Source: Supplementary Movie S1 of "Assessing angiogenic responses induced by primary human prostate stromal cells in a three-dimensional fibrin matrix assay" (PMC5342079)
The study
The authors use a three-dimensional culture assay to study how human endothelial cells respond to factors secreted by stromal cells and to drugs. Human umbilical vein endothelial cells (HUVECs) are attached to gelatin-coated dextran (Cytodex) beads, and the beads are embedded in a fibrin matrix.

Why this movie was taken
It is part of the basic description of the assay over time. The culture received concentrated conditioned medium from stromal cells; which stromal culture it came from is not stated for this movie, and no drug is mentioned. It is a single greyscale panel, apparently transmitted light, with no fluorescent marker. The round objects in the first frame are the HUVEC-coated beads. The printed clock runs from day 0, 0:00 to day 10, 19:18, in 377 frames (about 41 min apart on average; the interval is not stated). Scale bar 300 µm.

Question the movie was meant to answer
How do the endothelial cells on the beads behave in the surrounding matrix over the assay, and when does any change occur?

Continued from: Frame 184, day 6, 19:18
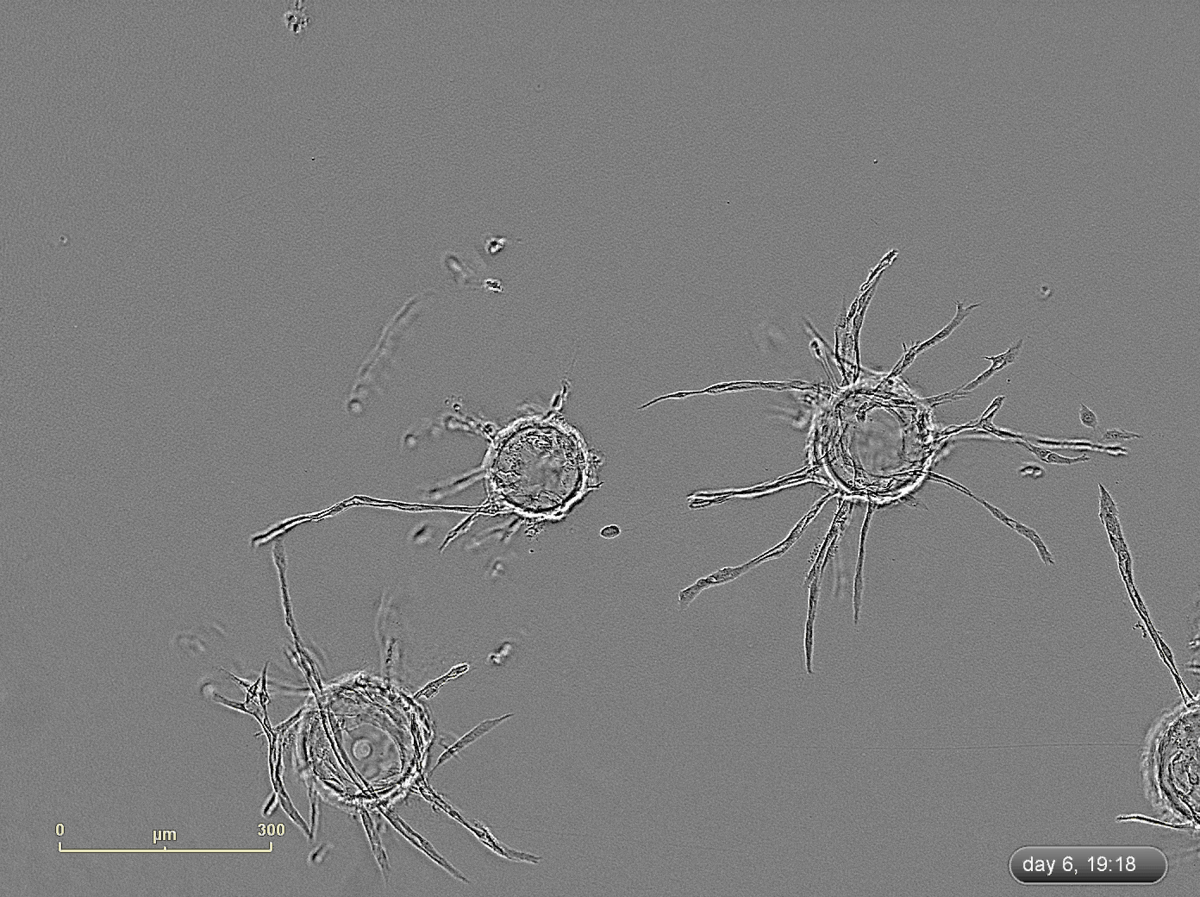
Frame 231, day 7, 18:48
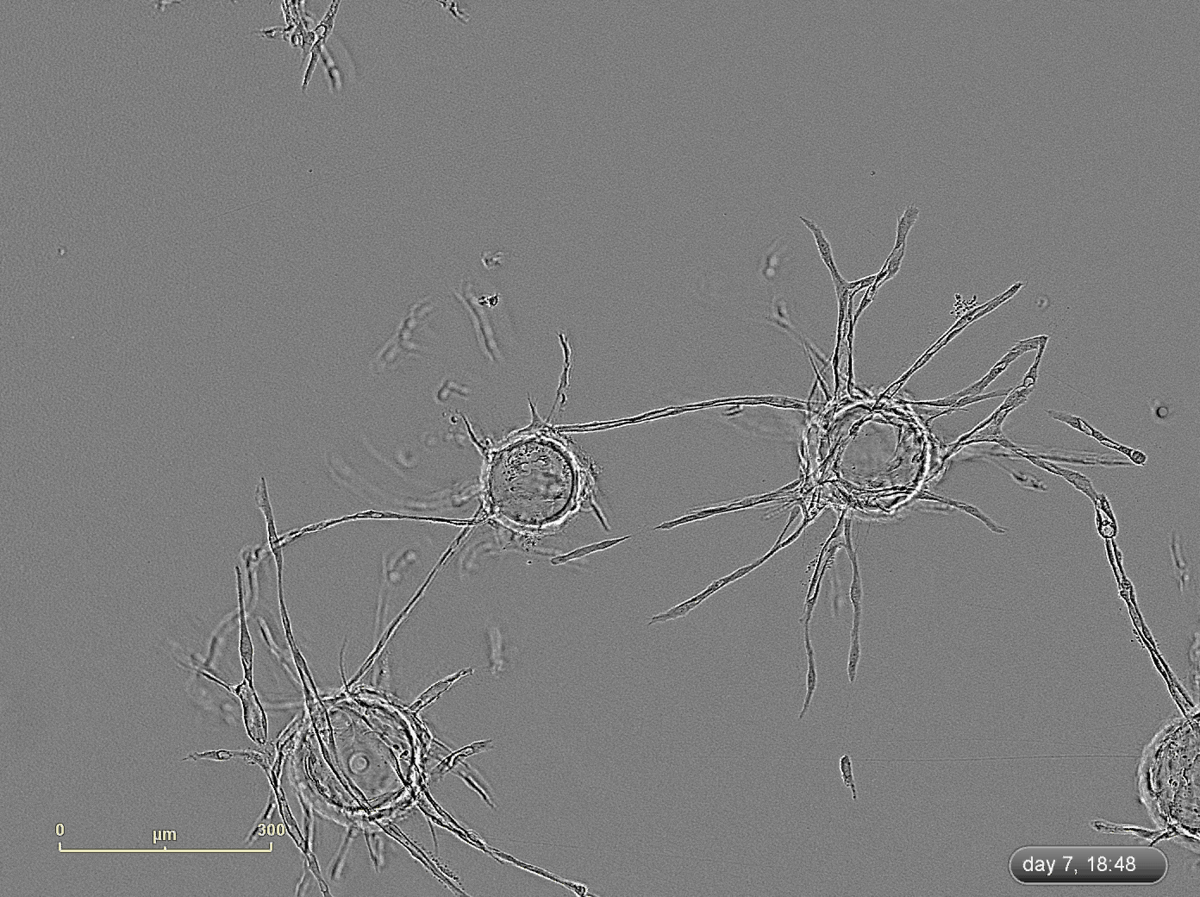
The endothelium is passing from separate sprouts toward a network, as elongation now brings sprout tips together. The partly visible bead's strand, which had drawn back earlier, meets the upper right bead's sprout by day 6, 21:18 and stays aligned with it. The upper right bead's leftward sprout advances about 110 µm and reaches the smallest bead around day 7, 10:48 to 14:48, while a thinner process spans from the smallest bead to the largest. Two neighbouring sprouts of the upper right bead also meet tip to tip by 15:48 and then shift together as a closed loop, the best sign so far of real adhesion, possibly through VE-cadherin. Overlap in depth remains possible at the other contacts, and no shared lumen is shown.

The largest bead's upward sprout has grown about 90 µm past its meeting point, weakening the case for an end-to-end anastomosis there.

Leader–follower cohesion remains fragile. A lower sprout of the upper right bead loses its end by 10:48, and the isolated spindle moves farther out. Near the smallest bead, the rounded leader that the upper right bead's long sprout had lost elongates and is apparently rejoined by that sprout by 6:48, then separates again by 14:48. A lost leader can thus survive and be recovered, but the renewed link need not last.

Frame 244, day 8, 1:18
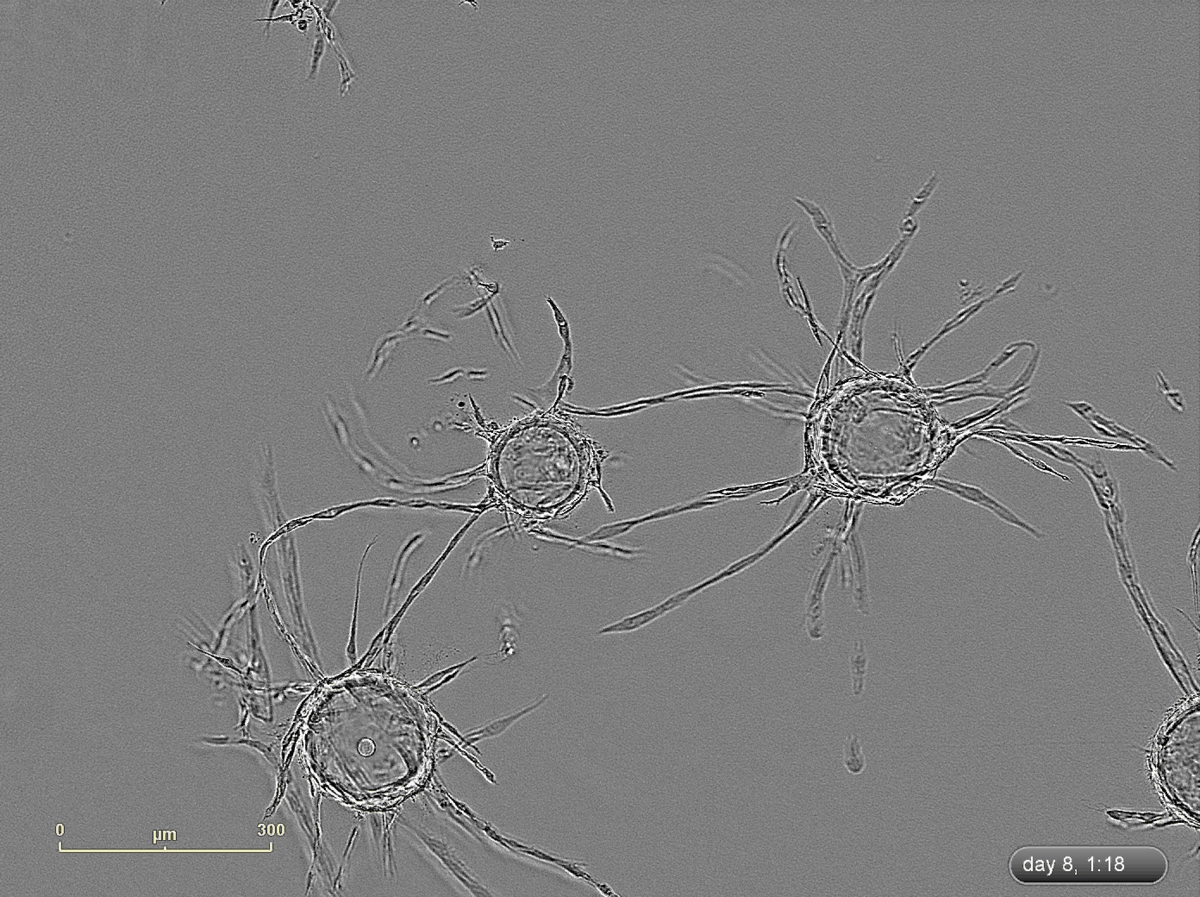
The endothelial network is gaining links while losing poorly held tip cells. The strand joining the upper right and partly visible beads loses the bulge at its junction and looks broad and continuous from 23:18, probably as cells flatten and realign; a lumen remains unproven. The upper right bead's leftward sprout closes on its own lost leader again by 20:18 and overlaps a process at the smallest bead, while its neighbouring sprout gains roughly 80 µm, mostly by 23:18. The loop between two upper sprouts stays closed as it shortens.

This bead's two lower sprouts fail almost together. One releases its leading cell by 23:18, leaving a rounded stump; the other snaps back about 70 µm in the half hour to 23:48 and ends in a knob. Recoil that fast suggests both were under tension, so traction probably outpaced follower supply or junction strength. The older isolated cell rounds up at 23:48 and shows two adjoining round halves by day 8, 0:18, a sequence that fits cell division better than fragmentation, but blur then hides the outcome.

Near the largest bead, the crossing strand is sharp while the upward sprout is blurred, so at least parts lie at different depths, further weakening the proposed anastomosis there.

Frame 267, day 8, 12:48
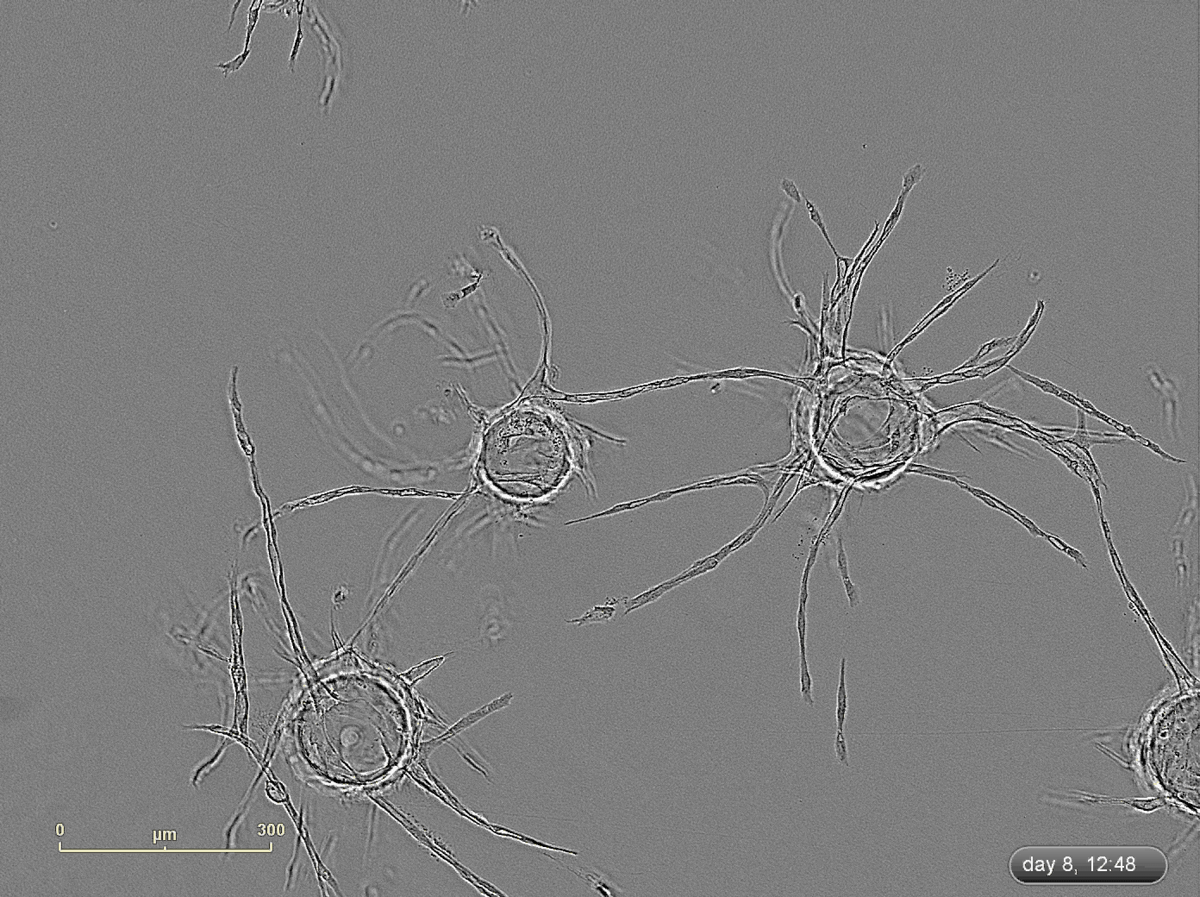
The endothelium keeps elongating, but not every contact holds. The upper right bead's lower sprout, which had ended in a knob, extends from about 190 to 300 µm, so that tip recovered. The largest bead's upward sprout, the upper right bead's lower right sprout and the smallest bead's upward sprout each gain roughly 90 to 110 µm, 8 to 10 µm per hour, probably by leader migration with followers elongating or dividing behind.

Two bridges, from the upper right bead to the smallest and partly visible beads, persist throughout, which favours adhesion over chance crossing. The loop between two upper sprouts narrows to a slit as its arms come together, and a single tip extends from it; the formerly separate spindle nearby now lines up with this forked sprout, possibly rejoining it. By contrast, the lower leftward sprout ends freely beside the smallest bead, so its earlier overlap was not a durable junction. Its neighbour stalls as its tip turns granular and nearly separates, perhaps a dying leader.

The largest bead's upward sprout now appears sharp where it crosses the smallest bead's strand, so the earlier depth argument is weaker, though it still grows straight past. Below the upper right bead, the lost leader and the older isolated cell line up end to end by 2:48 in a chain about 170 µm long. The older cell has therefore respread, which makes fragmentation unlikely and division more plausible.

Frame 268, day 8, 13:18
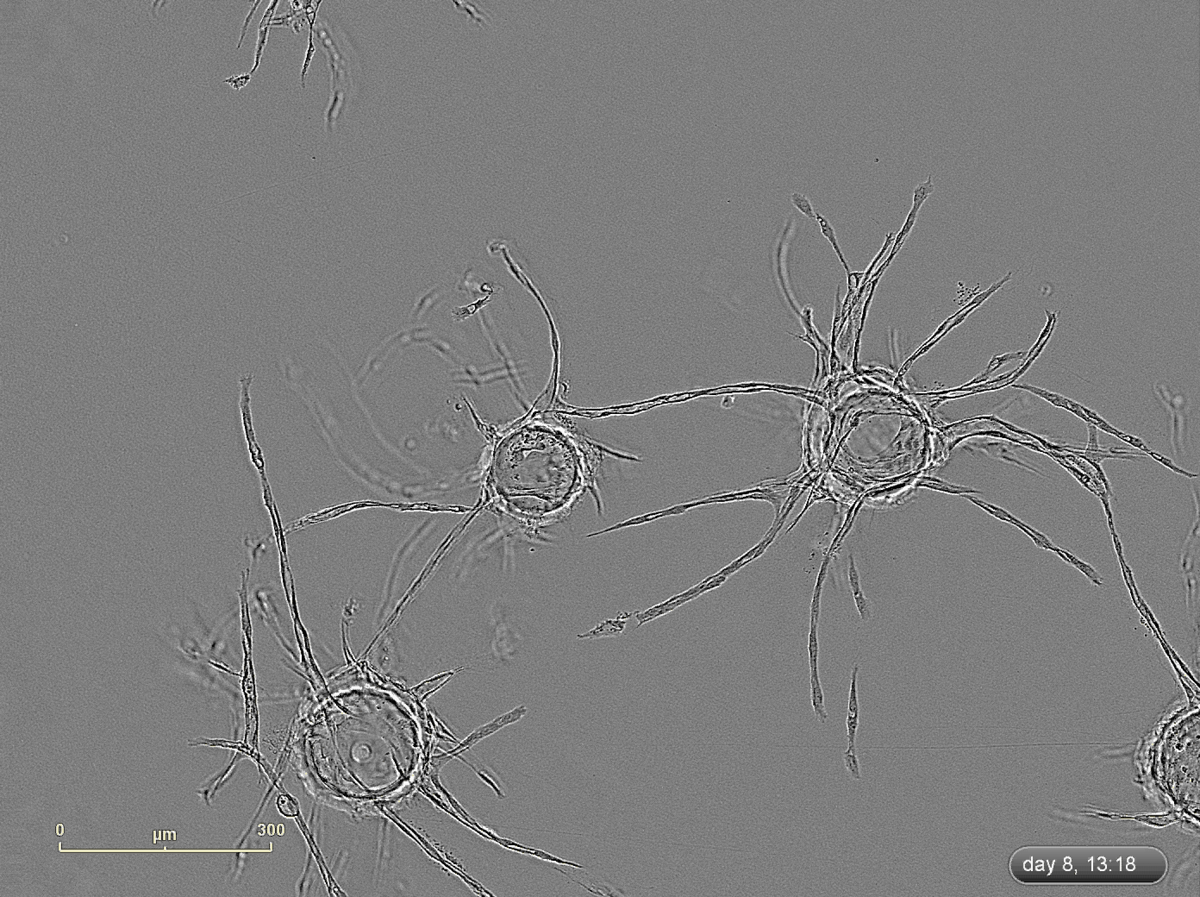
The endothelial network makes no clear structural change in this half hour. Beads, bridges and detached cells all shift together by roughly 25 to 30 µm, which points to displacement of the stage or the whole gel rather than migration. Once that is allowed for, most sprout tips move less than about 10 µm, as expected if outgrowth continues at the recent 8 to 9 µm per hour.

Both bridges from the upper right bead remain continuous through the shift, but because the whole field moved together, this does not test how strong their junctions are. The granular leader on the lower left sprout is still separated by a narrow gap, so it has neither rejoined nor migrated away, which remains compatible with a dying cell. The free sprout beside the smallest bead may have drawn its fine tip back by about 10 µm, too little to separate retraction from a loss of focus.

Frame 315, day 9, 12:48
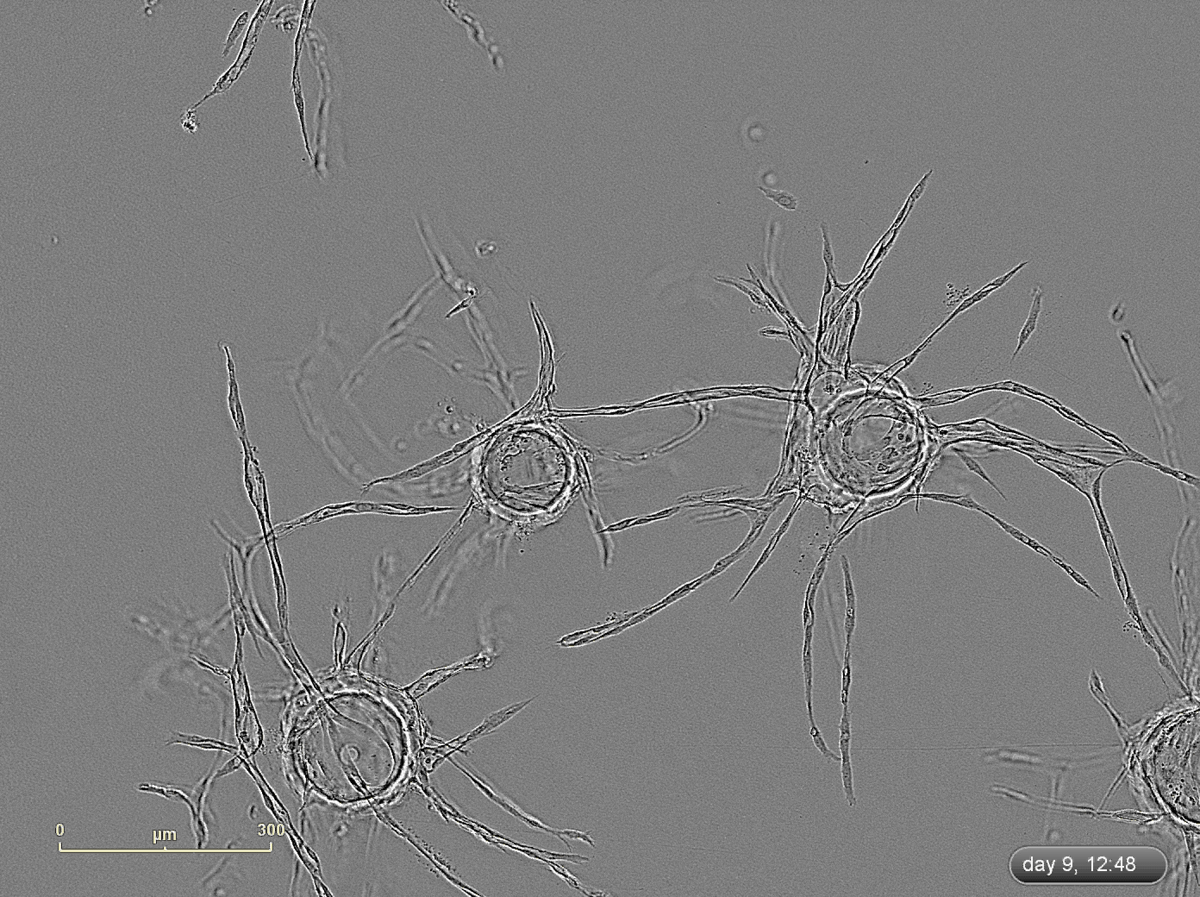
The endothelial network now remodels as much as it grows: established bridges persist while leading cells are lost, replaced or recovered. The smallest bead's upward sprout shortens from about 250 to 175 µm, mostly between day 8, 22:18 and 23:48, leaving a rounded body near its old tip and, for a time, a faint trail, which suggests the follower recoiled after losing its leader. The upper right bead releases a spindle cell from an upper branch by day 8, 18:48 and another from its right-hand fork by day 9, 5:48; the fork's other arm is now continuous with the once-separate spindle, supporting rejoining. The largest bead's upward sprout gains about 60 µm by day 8, 19:18, then stops.

Breaks also heal. The upper right bead's upper right sprout parts near its base by day 8, 21:48, leaving about 180 µm of it free, and looks continuous again by day 9, 3:18. Below the bead, the stump that had lost its leader meets the chain of detached cells by 3:48, forming a strand about 350 µm long. On the lower left sprout the gap has closed, with granules beside a smooth tip; a follower probably overtook a dying leader, although that leader's recovery is possible.

The smallest bead meanwhile sends one process across the lower leftward sprout's tip and another up to the bridge, but the first is blurred and runs on past, so anastomosis remains unproven.

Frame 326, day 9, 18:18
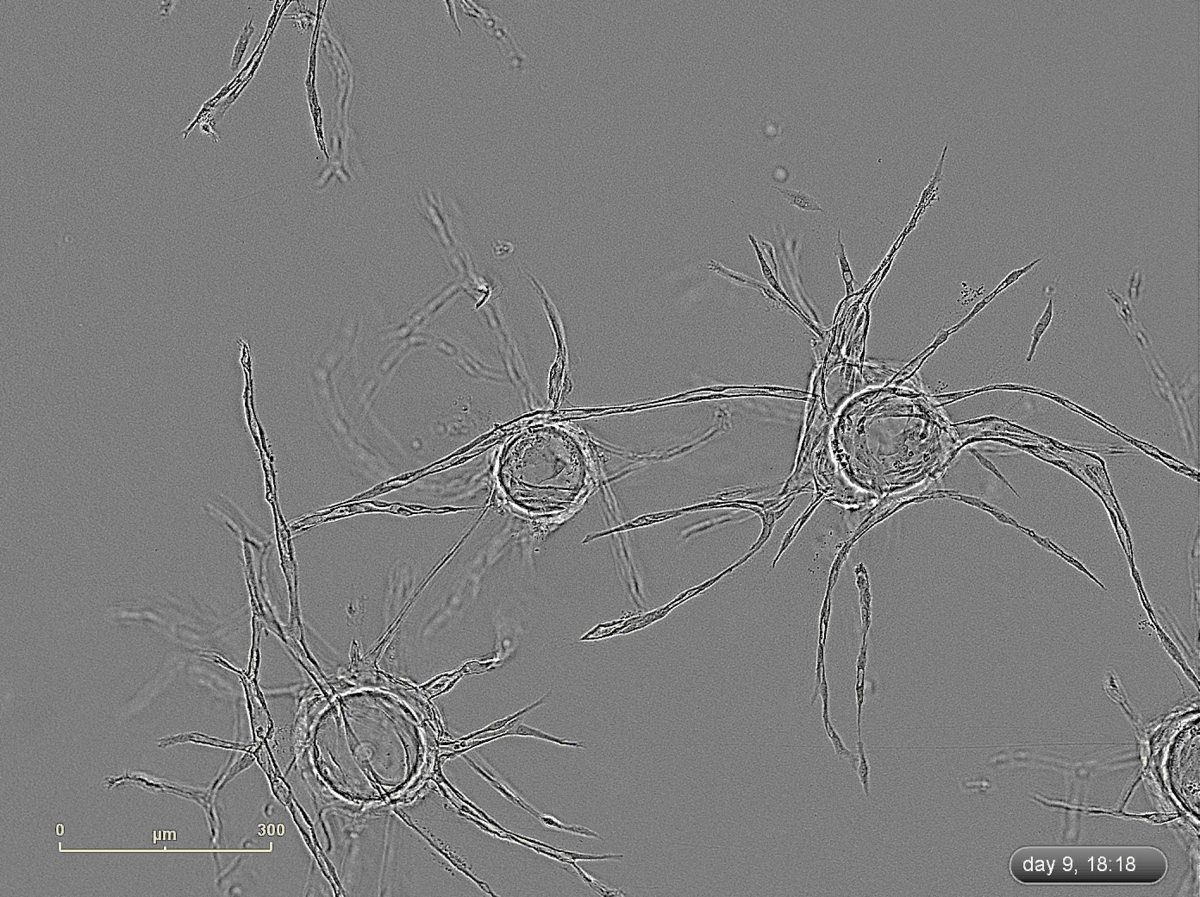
The endothelium closes a narrow new loop while other tips recover or branch. The smallest bead's upper leftward sprout touches its lower neighbour by about 13:48, and the point where the two merge then shifts some 60 µm outward by 18:18, so its leader is probably crawling along the neighbouring sprout at roughly the usual 10 to 13 µm per hour. They merge before reaching the place where the largest bead's upward sprout crosses. The contact lasts, but beyond it the two cannot be told apart, and fusion is unproven.

The smallest bead's upward sprout regrows about 25 µm, partly as a fine tip, so recoil after losing a leader was not terminal. A sprout on the largest bead's right shows a second, splayed tip by 15:48 that lengthens further, suggesting new tip-cell activity. The link between these beads thins to a straight thread, probably as a cell body leaves it.

The upper right bead's lower leftward sprout advances about 40 µm, staying sharp across a blurred process, which favours crossing at different depths over anastomosis.

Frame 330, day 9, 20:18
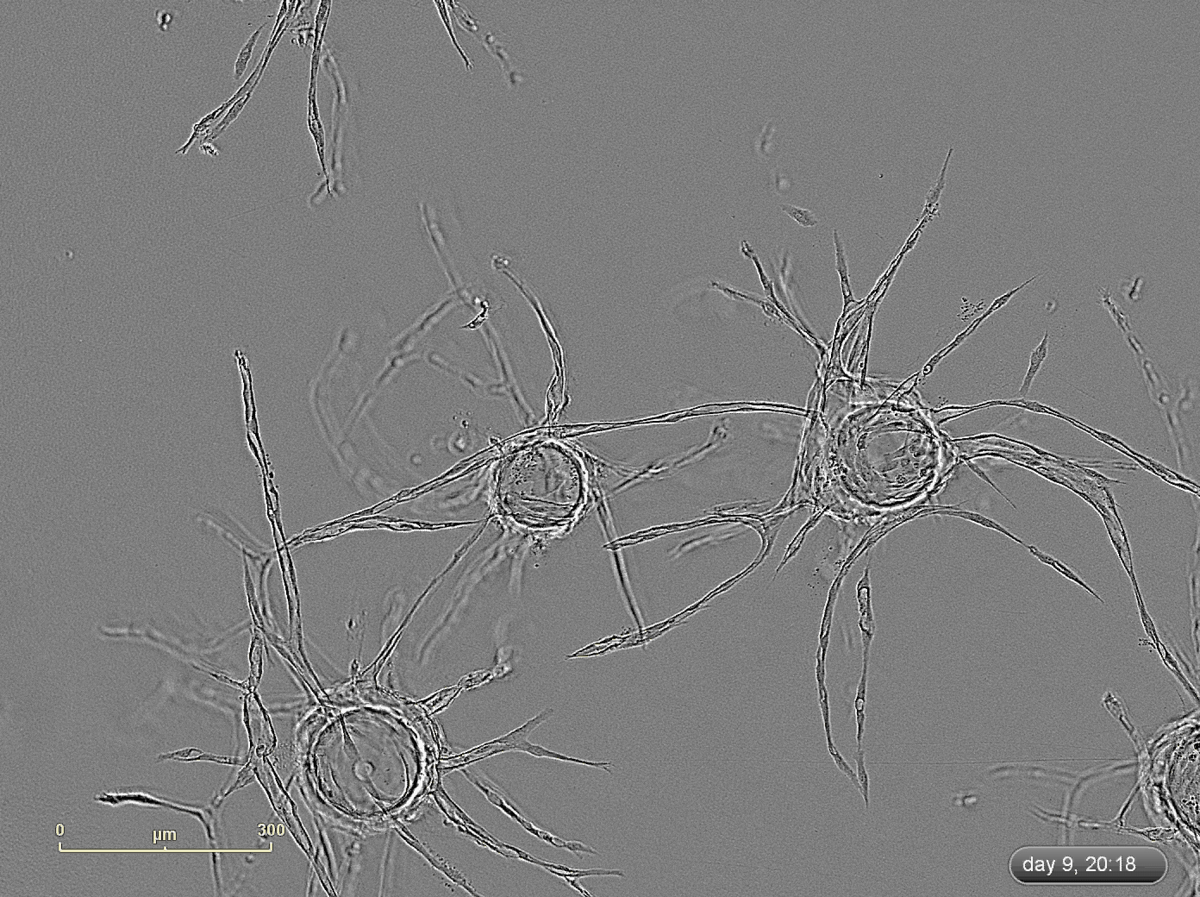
The endothelium is re-extending toward cells it had lost, while outgrowth and retraction continue side by side. The smallest bead's upward sprout lengthens by about 50 µm within an hour and by 19:18 reaches the rounded body left near its old tip, then holds there. That pace suggests a stretching leader or thin process advancing along the earlier track; whether the body is a living cell, and whether a junction re-forms, cannot be seen. The detached spindle beyond the upper right bead moves inward and puts out a thin process to the arching sprout below, so detachment may be reversible.

One arm of the largest bead's splayed tip gains about 40 µm, fast enough to suggest cell stretching. By contrast, the upper right bead's upper leftward sprout withdraws about 20 to 30 µm, while the lower one advances 15 to 20 µm.

The smallest bead's process crossing that upper leftward sprout is now sharp where the sprout ends almost at it, so the earlier depth argument against contact is weaker; anastomosis remains unproven.

